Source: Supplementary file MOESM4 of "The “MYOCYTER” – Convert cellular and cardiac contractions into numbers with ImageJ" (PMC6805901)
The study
The authors present an ImageJ macro that measures movement of heart muscle cells and whole hearts from ordinary videos, using the difference between successive frames ("speed") and the difference from a reference frame ("amplitude").

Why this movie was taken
It is an example recording in which one cell fills only a small part of the image. It probably shows a cardiomyocyte isolated from an adult male C57BL/6J mouse. Adult cells were kept in Krebs-Ringer buffer at 37 °C and electrically paced at 1 Hz; no drug is stated for this cell. Single panel, greyscale transmitted light, no fluorescent marker. Videos in the study were taken by smartphone through the eyepiece at 120 or 240 frames per second; the rate here is not stated, and many frames are duplicates. No scale bar or clock.

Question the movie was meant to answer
How do the cell's shape and position change over time, and which parts of the image change from frame to frame?

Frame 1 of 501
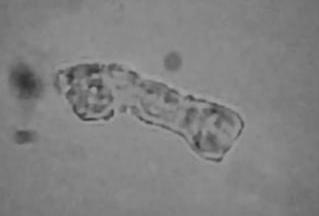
An isolated heart muscle cell, probably from an adult mouse ventricle, lies free in saline, cut off from the neighbours and matrix that would normally load it. In adult cardiomyocytes generally, a pacing pulse depolarises the membrane, L-type channels admit a little calcium, and ryanodine receptors release much more from the sarcoplasmic reticulum. Calcium binding to troponin lets myosin pull on actin, so the cell shortens along its myofibrils; SERCA and the sodium-calcium exchanger then clear the calcium and the cell re-lengthens. With pacing near 1 Hz, the recording tests how faithfully outline movement reports that cycle.

The cell is elongated and still has a continuous refractile border around much of its length, with one blunt, angular end like those left when intercalated discs are pulled apart. It is not a clean rod, though: the opposite end is swollen, lumpy and granular, joined through a narrower, bent middle. That end may be partly hypercontracted or damaged by enzymatic isolation, or a second cell or fragment may be attached. Sarcomere striations are not resolved, so sarcomere length cannot be judged. One frame cannot show whether the cell is at rest or mid-beat; the out-of-focus bodies nearby, probably debris, may help separate contraction from drift.

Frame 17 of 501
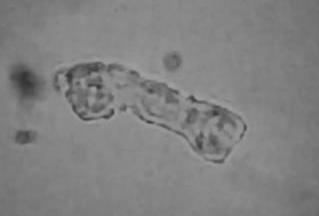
The cell passes the peak of a contraction and then re-lengthens. It shortens by a further half percent or less over the first few frames, then from about frame 9 its blunt end moves outward along the long axis, so the cell regains roughly 2.5 percent of its length and is still moving at the end. The neighbouring out-of-focus bodies hold their places, so this is not drift of the whole field. The displacement grows from the narrow middle toward the blunt tip, which suggests distributed lengthening rather than a rigid shift. The swollen end takes part too: its outer protrusion moves outward, in the opposite direction, about a third as far as the blunt tip, while the main swollen body shifts little.

Underneath, falling calcium would let cross-bridges detach, while titin and other structures compressed during shortening push the sarcomeres back out. No external load is evident that would stretch the cell. The opening frame therefore probably caught the cell just before peak shortening, not at rest. A repeat of the movement is needed to tie it to pacing.

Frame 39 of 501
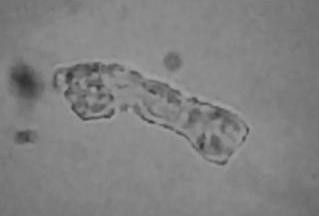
The cell finishes most of its re-lengthening and settles toward its resting length. The blunt tip keeps moving outward through the first half of the interval, then nearly stops, and the whole cell gains roughly another two percent of its length. No new shortening begins. Because this continues the earlier movement and then levels off, it supports relaxation after a beat, though a full cycle has not yet been seen.

The slowing fits late relaxation: as SERCA and the sodium-calcium exchanger bring calcium toward its diastolic level, few cross-bridges would remain attached, and the restoring force from compressed titin would fade as sarcomeres near slack length. Calcium and sarcomere length are not measured here.

The inner part of the swollen end stays almost fixed, so it may be stuck to the dish or simply lie near the point toward which both ends contract. Its outer protrusion still moves outward, about a quarter as far as the blunt tip. The blunt end also swings slightly sideways, one corner travelling about a third farther than the other, so the bent cell pivots a little or lengthens unevenly across its width.

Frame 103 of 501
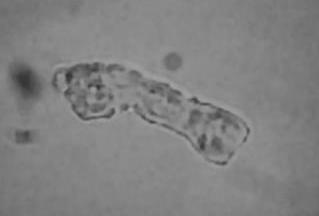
The cell now rests in diastole, holding the length it reached at the end of the last relaxation. The blunt tip moves outward by well under one percent of cell length, and neither the bent middle nor the swollen end changes its outline. This plateau supports the earlier reading that the outward movement was relaxation to a resting length rather than a steady slide of the cell.

At rest, calcium is probably low enough that few cross-bridges pull, with titin and the cytoskeleton setting the slack length; neither calcium nor force is measured here. No local shortening travels along the cell, so there is no mechanical sign of a spontaneous calcium wave, although a weak one could go unseen. The swollen end is not visibly contracting further, so any damage there looks stable over this interval. The pause fits the gap between paced beats, but the next contraction is still needed to show it.

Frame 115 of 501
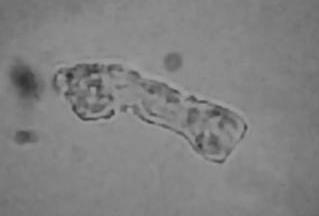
The cell leaves diastole and begins to shorten, the first contraction onset seen here. It holds its resting length for almost the whole interval, then in the last two or three frames the blunt tip moves back toward the middle by roughly one to two percent of cell length. Nearby bodies stay put, so the field has not shifted. The onset is steeper than the earlier re-lengthening, and its reversed direction strengthens the reading of that movement as relaxation.

Underneath, a paced action potential has probably triggered calcium release from the sarcoplasmic reticulum, so cross-bridges are starting to pull against almost no external load. Neither the stimulus nor calcium is visible, and a spontaneous beat remains possible.

The blunt half's internal landmarks move inward almost together, the narrow middle moves about half as far, and the swollen end hardly at all. Much of this early shortening therefore seems to lie in the middle and at its junction with the blunt half, while the swollen end serves as the near-stationary end.

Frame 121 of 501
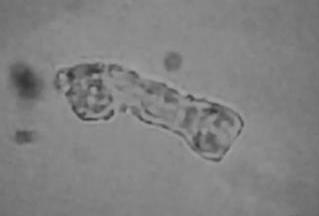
The cell keeps contracting: its blunt tip moves a further two percent or so of cell length toward the middle, somewhat more of it in the first half of the interval, and then slows without reversing. With the inward pull at the other end, the cell is now nearly 5 percent shorter than at rest, roughly matching the earlier re-lengthening, so it is probably nearing peak contraction. Slowing could reflect cross-bridge activation passing its peak as calcium falls, while compressed titin increasingly opposes further shortening; neither is measured here.

Landmarks nearest the blunt tip move inward almost twice as far as those where the blunt half meets the middle, and the middle itself moves about a third as far as the tip. Myofibrils are therefore probably shortening within the blunt half as well as through the middle.

The small protrusion at the far end moves inward too, about a third as far as the blunt tip, although the main swollen body moves little. Because the protrusion travels farther toward the middle than the body beside it, simple towing explains it poorly; the outer part of the swollen end probably contracts itself.

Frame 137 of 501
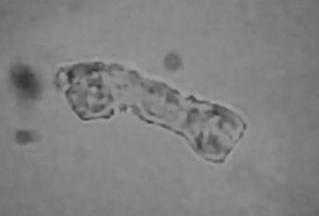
The cell passes through peak contraction and begins to relax, so one shortening has now been followed from diastole through its peak into re-lengthening. The cell shortens a little more until about frame 125, some 12 frames after onset, when it is between 5 and 5.5 percent shorter than at rest. It lingers there only briefly: from about frame 129 the blunt tip moves outward, and the cell has regained a little over 2 percent of its length by the end, still moving. Landmarks where the blunt half meets the middle follow about two-thirds as far, so the lengthening is again distributed. The main swollen body shifts little, while its protrusion eases back outward.

At the turning point, cross-bridge pull and internal restoring forces probably balance; as calcium is cleared and bridges detach, recoil wins. Neither calcium nor force is measured here.

This peak-then-lengthen pattern repeats the opening sequence, so the first frame was probably just short of peak contraction. The two relaxation onsets lie about 120 frames apart, which would fit 1 Hz pacing if the recording ran at 120 frames per second, though the rate is not stated.

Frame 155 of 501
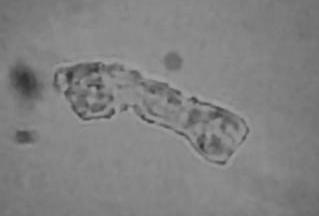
The cell completes most of its relaxation and settles toward diastolic length again. It regains a further 2 percent or so of its length, mainly in the first half of the interval, then slows almost to a stop. This repeats the earlier relaxation, including its slowing late phase, so the cell is behaving elastically over a beat with no sign of persistent shortening. Calcium removal and cross-bridge detachment probably outpace remaining pull at first; recoil then weakens as the sarcomeres approach slack length, although none of this is measured.

The two corners of the blunt end do not travel equally: one advances about one and a half times as far, and the whole end swings slightly sideways, as it did before. The two edges of the cell at the junction with the middle, however, move outward by similar amounts. Most of the swing therefore probably arises inside the blunt half, as myofibrils re-lengthen unevenly across its width, and less from pivoting at the bent middle. The swollen body stays almost in place, while its small outer protrusion shifts outward, reversing its earlier inward movement.

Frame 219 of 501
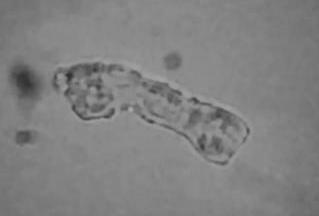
The cell is back in diastole and stays there, making this the second rest between beats. Its blunt end creeps outward by no more than about one percent of cell length, mostly early on, and then holds steady. That creep is probably the tail of relaxation, as the last cross-bridges detach and recoil fades near slack length.

No shortening, local twitch or travelling band of contraction appears, so the cell shows no visible sign of an extra beat or spontaneous calcium wave. Its sarcoplasmic reticulum is probably retaining its reloaded calcium until the next stimulus, although calcium is not measured and weak release could be missed. The swollen end keeps its outline and granular texture through another rest, arguing against progressive hypercontracture there.

If the spacing of about 120 frames between relaxations holds, the next contraction should begin in the early 230s, so continued rest here fits regular pacing without yet proving it.

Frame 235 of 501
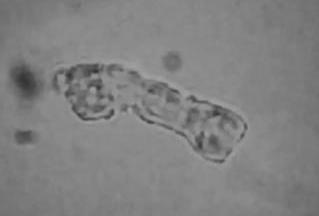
The cell starts its second observed contraction, giving the first onset-to-onset interval. It stays at diastolic length until just before the end, then its blunt tip pulls inward by roughly 1.5 to 2 percent of cell length within about three frames, while nearby bodies stay put. This onset follows the previous one by 120 frames, the same as the spacing between relaxations. The beat is therefore regular over this cycle, which favours pacing over random spontaneous activity, and would equal 1 Hz at 120 frames per second.

The abrupt start after quiet rest fits a stimulated action potential triggering near-synchronous calcium release, although neither is visible. From the middle to the blunt tip, movement starts almost together; no contraction band sweeps along the cell as a slow calcium wave might produce.

The tip moves furthest, landmarks where the blunt half meets the middle about two-thirds as far, the middle about a third as far, and the swollen end barely. Shortening is again shared along the cell, and the tip also swings slightly sideways.

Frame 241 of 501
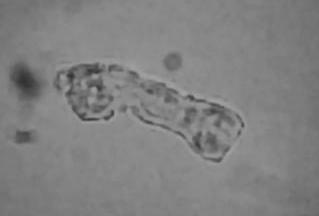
The cell carries its second contraction toward its peak: the blunt end pulls inward by nearly 2 percent more of cell length, somewhat more of it in the first half of the interval, and slows without reversing. The first contraction slowed in the same way 120 frames earlier, and the total shortening is the same so far, nearly 5 percent end to end. Calcium release and myofilament activation are therefore probably similar in these two beats, although neither is measured.

The junction with the middle moves about two-thirds as far as the tip, and the middle about 40 percent as far, so shortening is again spread along the cell. At the other end, the outer protrusion of the swollen body moves inward nearly half as far as the blunt tip, and the body itself follows only slightly. Movement that grows outward from the swollen body is hard to explain by towing and probably means that this end contracts too. The blunt end's two corners spread apart and the blunt half widens by several percent, as a shortening cell of constant volume should thicken.

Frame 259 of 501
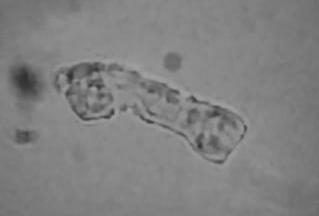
The cell passes through its second contraction peak and starts to relax. It shortens slightly further, to a little over 5 percent below its resting length at about frame 245, then from about frame 250 its blunt tip moves steadily outward, so that nearly 3 percent of cell length is regained by the end. The peak again comes about 12 frames after contraction onset, relaxation is under way about 17 frames after onset, and both follow the previous beat by 120 frames. Beat spacing and time spent contracted therefore repeat, suggesting that calcium release and removal follow a similar course in each beat, although calcium is not measured.

Near the peak, remaining cross-bridge pull probably balances restoring forces; once enough bridges detach, compressed titin can push the sarcomeres outward.

Landmarks in the blunt half and at its junction move outward with the tip, and the middle moves less. The swollen body shifts little, but its outer protrusion moves outward about a third as far as the blunt tip. One corner of the blunt end again advances farther than the other, by about 40 percent, so pivoting or uneven lengthening across the cell recurs with relaxation.

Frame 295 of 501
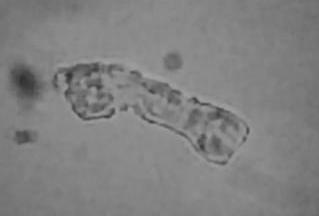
The cell finishes relaxing from its second contraction and settles into diastole. Its blunt end moves outward by roughly another 1.5 percent of cell length, most of it in the first third of the interval, then creeps, so contraction and the bulk of relaxation occupy only about two-fifths of the roughly 120-frame cycle. That leaves a long rest in which calcium can probably be cleared and the sarcoplasmic reticulum reloaded, although calcium is not measured. The slowing again fits fading titin recoil near slack length.

The junction with the middle moves about two-thirds to three-quarters as far as the blunt end and landmarks farther inward move less, so this late lengthening is shared between the blunt half and the middle. The end also swings slightly sideways, repeating the earlier swing. The swollen body moves little, but its outer protrusion shifts outward nearly half as far as the blunt tip, reversing its inward movement; it thus follows this beat too. No extra twitch or contraction wave interrupts the rest.

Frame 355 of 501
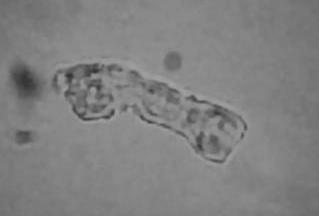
The cell stays in diastole for nearly all of this interval and then begins its third observed contraction. Its blunt end holds the same position until about frame 352, then pulls inward by nearly 2 percent of cell length by frame 355, while nearby bodies stay put. This onset comes 120 frames after the last, so two successive cycles now match to within about a frame. That strengthens the case for pacing, although the stimulus itself is not seen.

The quiet rest shows no extra twitch or travelling contraction, so the sarcoplasmic reticulum has probably held its calcium until an action potential triggered release; neither is measured. The unchanged resting length also argues against residual cross-bridge pull building up between beats.

The junction with the middle moves inward about three-quarters as far as the tip, the middle a little over a third as far, and the swollen end hardly moves, repeating the earlier gradient. The blunt end also shifts slightly sideways as it shortens. The beat is caught early, and its peak is still to come.

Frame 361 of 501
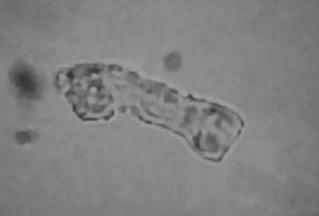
The cell carries its third contraction toward peak shortening: its blunt end pulls in by a further 2 percent of cell length, without reversing. With the onset and the inward pull at the other end, the cell is now about 4.6 percent shorter than at rest, close to earlier beats at this stage, so calcium release and myofilament activation are probably similar again, though neither is measured. The movement slows somewhat but has no clear plateau yet, so cross-bridge pull probably still exceeds the internal restoring forces.

The blunt end's two corners move unequally, one travelling about 40 percent farther, so the asymmetry seen in relaxation also appears in contraction. The corners also spread apart and the blunt half widens by several percent, which fits thickening at constant volume. The junction with the middle moves about two-thirds as far as the tip. The swollen body moves little while its outer protrusion again shifts inward, by nearly a third as much as the blunt tip, as expected if that end contracts too.

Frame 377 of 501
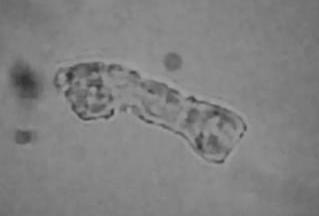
The cell passes through its third contraction peak and begins to relax, so the sequence of shortening, brief peak and re-lengthening has now recurred in three beats. It shortens slightly further, to about 5 percent below resting length near frame 365, then from about frame 369 its blunt end moves outward by roughly 2 percent of cell length and is still moving at the end.

The peak again comes about 12 frames after onset and relaxation is under way about 17 frames after onset, 120 frames after the last beat, so calcium release and removal probably keep the same timing from beat to beat. Once calcium falls and enough cross-bridges detach, compressed titin can push the sarcomeres outward; neither is measured.

The junction with the middle moves about 70 percent as far as the tip, and the swollen body shifts little while its protrusion moves outward. One blunt-end corner again advances about a third farther than the other, and a slight sideways swing persists.

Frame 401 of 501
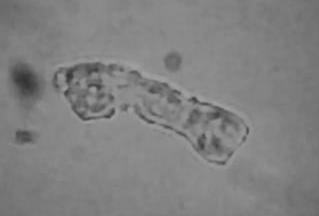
The cell completes most of its third relaxation and approaches diastolic length again. Its blunt end moves outward by roughly 1.5 to 2 percent of cell length, mainly in the first half of the interval, then only creeps. The same fast-then-slow course followed the two earlier peaks, so the cell again shows no sign of staying shortened. Calcium is probably near its diastolic level by now, with few cross-bridges still attached and titin recoil fading near slack length, though none of these is measured.

The junction with the middle moves outward about two-thirds as far as the tip, so lengthening is again shared along the cell. One corner of the blunt end advances about a third farther than the other, much as in the first part of this relaxation, through pivoting or uneven lengthening across the cell. The swollen body stays put while its outer protrusion edges outward, and no extra twitch interrupts the recovery.

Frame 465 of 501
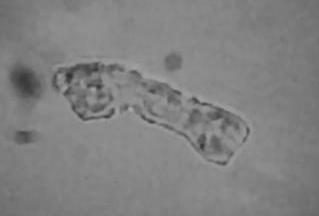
The cell rests in diastole for another full pause between beats. Its blunt end creeps outward by only about half a percent of cell length, mostly early on, and then holds, so this is probably the last tail of relaxation. With few cross-bridges likely still attached, titin and the cytoskeleton would set this slack length, which is the same as in the earlier rests. Three beats have therefore left no visible residual shortening.

No extra twitch or travelling contraction appears, so the sarcoplasmic reticulum is probably keeping its reloaded calcium, although weak release could go unseen. The swollen end and its outer protrusion hold their outline and texture, which shows that the protrusion's earlier shifts belonged to the beats and were not independent drift.

Onsets 120 frames apart predict the next contraction near frame 473; continued rest to this point is compatible with that rhythm but does not yet test it.

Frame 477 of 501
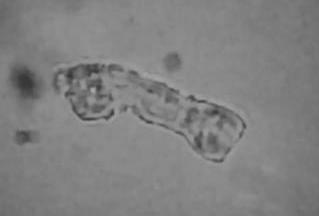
The cell begins its fourth observed contraction, at the time predicted from earlier beats. It keeps its diastolic length until about frame 472, then its blunt tip pulls inward by roughly 2.5 percent of cell length by frame 477, while nearby bodies stay put. Three successive onset intervals of 120 frames now agree, which makes pacing the likeliest driver, although the stimulus is not seen and the frame rate is not stated.

Abrupt shortening after quiet rest again fits an action potential triggering near-synchronous calcium release, with myosin pulling against little external load; neither calcium nor force is measured. No contraction band travels along the cell.

The junction with the middle moves about three-quarters as far as the tip, the middle nearly half as far, and the swollen body hardly at all, though its outer protrusion has begun to move inward. One blunt-end corner travels about a quarter farther than the other and the end swings sideways, so pivoting or uneven shortening across the cell again contributes to tip travel. The peak is still to come.

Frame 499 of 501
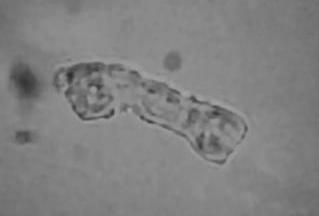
The cell passes through its fourth contraction peak and begins to relax. Its blunt tip pulls in by about another one percent of cell length by frame 481, peaks near frame 485, then from about frame 489 moves outward by about 2 percent and is still short of diastolic length. The timing again follows the last beat by 120 frames. The extent does not quite repeat: the cell shortens by about 4.4 percent here, against roughly 5 to 5.5 percent in the three observed beats before. Calcium release or myofilament response may have been a little weaker in this beat, though neither is measured and one smaller beat does not make a trend.

Near the peak, cross-bridge pull probably balances restoring forces; as bridges detach, titin recoil pushes the sarcomeres out. The junction with the middle travels about 70 percent as far as the tip, so lengthening is shared between the blunt half and the middle. One blunt-end corner again advances about a third farther than the other, and the swollen body shifts little while its protrusion moves outward.

Four evenly spaced beats favour regular pacing, but the recording nears its end before this recovery is complete.

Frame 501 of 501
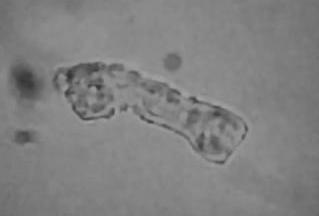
The cell is still partway through its fourth relaxation when the recording ends. Across these last two frames its blunt tip moves outward by no more than about half a percent of cell length, close to the limit of what the outline can show, and the cell remains about 1.5 percent shorter than at rest. That is compatible with slowing re-lengthening, as remaining cross-bridges detach and titin recoil weakens, but the interval is too short to establish it, and neither process is measured.

The swollen end and its protrusion keep their outline and position over these two frames, with no sign of new damage.

The return to full diastolic length after this beat goes unseen, so complete recovery is shown only for the earlier beats. Those still support a regular, probably paced cycle, in which both ends are drawn toward the inner part of the swollen body: the blunt tip travels farthest, and the outer protrusion moves a shorter way in the opposite direction.

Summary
An isolated heart muscle cell, probably adult mouse, shortens and re-lengthens rhythmically. In such cells generally, an action potential triggers calcium release from the sarcoplasmic reticulum and myosin pulls on actin; as calcium is cleared, compressed titin helps restore length. Only the movement is seen here.

The cell starts close to peak contraction, re-lengthens almost fully by about frame 39 and rests. Contractions begin near frames 113, 233, 353 and 473, 120 frames apart, which would be 1 Hz at 120 frames per second. They shorten the cell by about 5.4, 5.2, 4.9 and 4.4 percent end to end. Each peaks about 12 frames after onset (100 milliseconds at that rate), and relaxation is clearly under way by about 17 frames and half complete at about 25. Lengthening is fast, then slow, so more than half of each cycle is diastole. The first three observed beats recover fully to the same resting length; the fourth is still relaxing at frame 501. No extra twitch or contraction wave interrupts the rests, so regular pacing is likely, although no stimulus is seen. The middle and blunt half also start each contraction within about a frame of each other. Calcium waves are far slower, about 118 micrometres per second in permeabilised rat heart cells (PMC9842683), so near-synchronous, action-potential-driven release is likelier.

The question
The movie answers the question clearly for outline movement and partly for its mechanism. The cell shortens and re-lengthens in place, without lasting migration: its blunt end is pulled in at frames 121 and 241, is moving out at 377 and lies farther out at 501. The blunt half moves most, its junction with the middle about two-thirds as far, and the middle about a third. The inner swollen body is nearly stationary, and the outer protrusion moves the opposite way, about a third as far as the tip. Displacement therefore maps distance from the stationary region, not how strongly each part contracts: the middle shortens by about 6 to 7 percent, the blunt half by 4 to 6, and the swollen end by 3 to 4. The blunt half also widens by 6 to 9 percent. Steady neighbouring bodies exclude drift of the field. Absolute speed and sarcomere length cannot be measured without a frame rate, scale or resolved striations.

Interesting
First, the swollen body barely moves, yet it is not inert. Its outer protrusion travels farther toward the middle than the body beside it, which towing from the blunt side would not readily produce. Its inner part is probably the anchored or balance point of a cell that contracts along its whole length. I am confident of the movement, less so of active contraction there. Calcium imaging of that end and gentle detachment would test it.

Second, one corner of the blunt end travels about 1.3 to 1.5 times as far as the other, and the end swings sideways. The two edges of the junction move nearly equally, so the swing arises mostly within the blunt half. The longer, farther-moving edge shortens by 5 to 7 percent, the other by 3 to 4.5, which favours uneven shortening across the width over simple pivoting at the bent middle. Sarcomere imaging along both edges would confirm this.

Third, shortening of 4.4 to 5.4 percent is unremarkable: aged mouse cells paced at 8 Hz shortened by about 3 percent (PMC3776741), and sarcomeres in one example trace went from 1.76 to 1.62 micrometres, about 8 percent (PMC5376916). The fourth beat is the smallest, with unchanged timing and resting length. Slightly weaker calcium release is one explanation, ordinary variation another. A longer recording with calcium imaging would separate them.

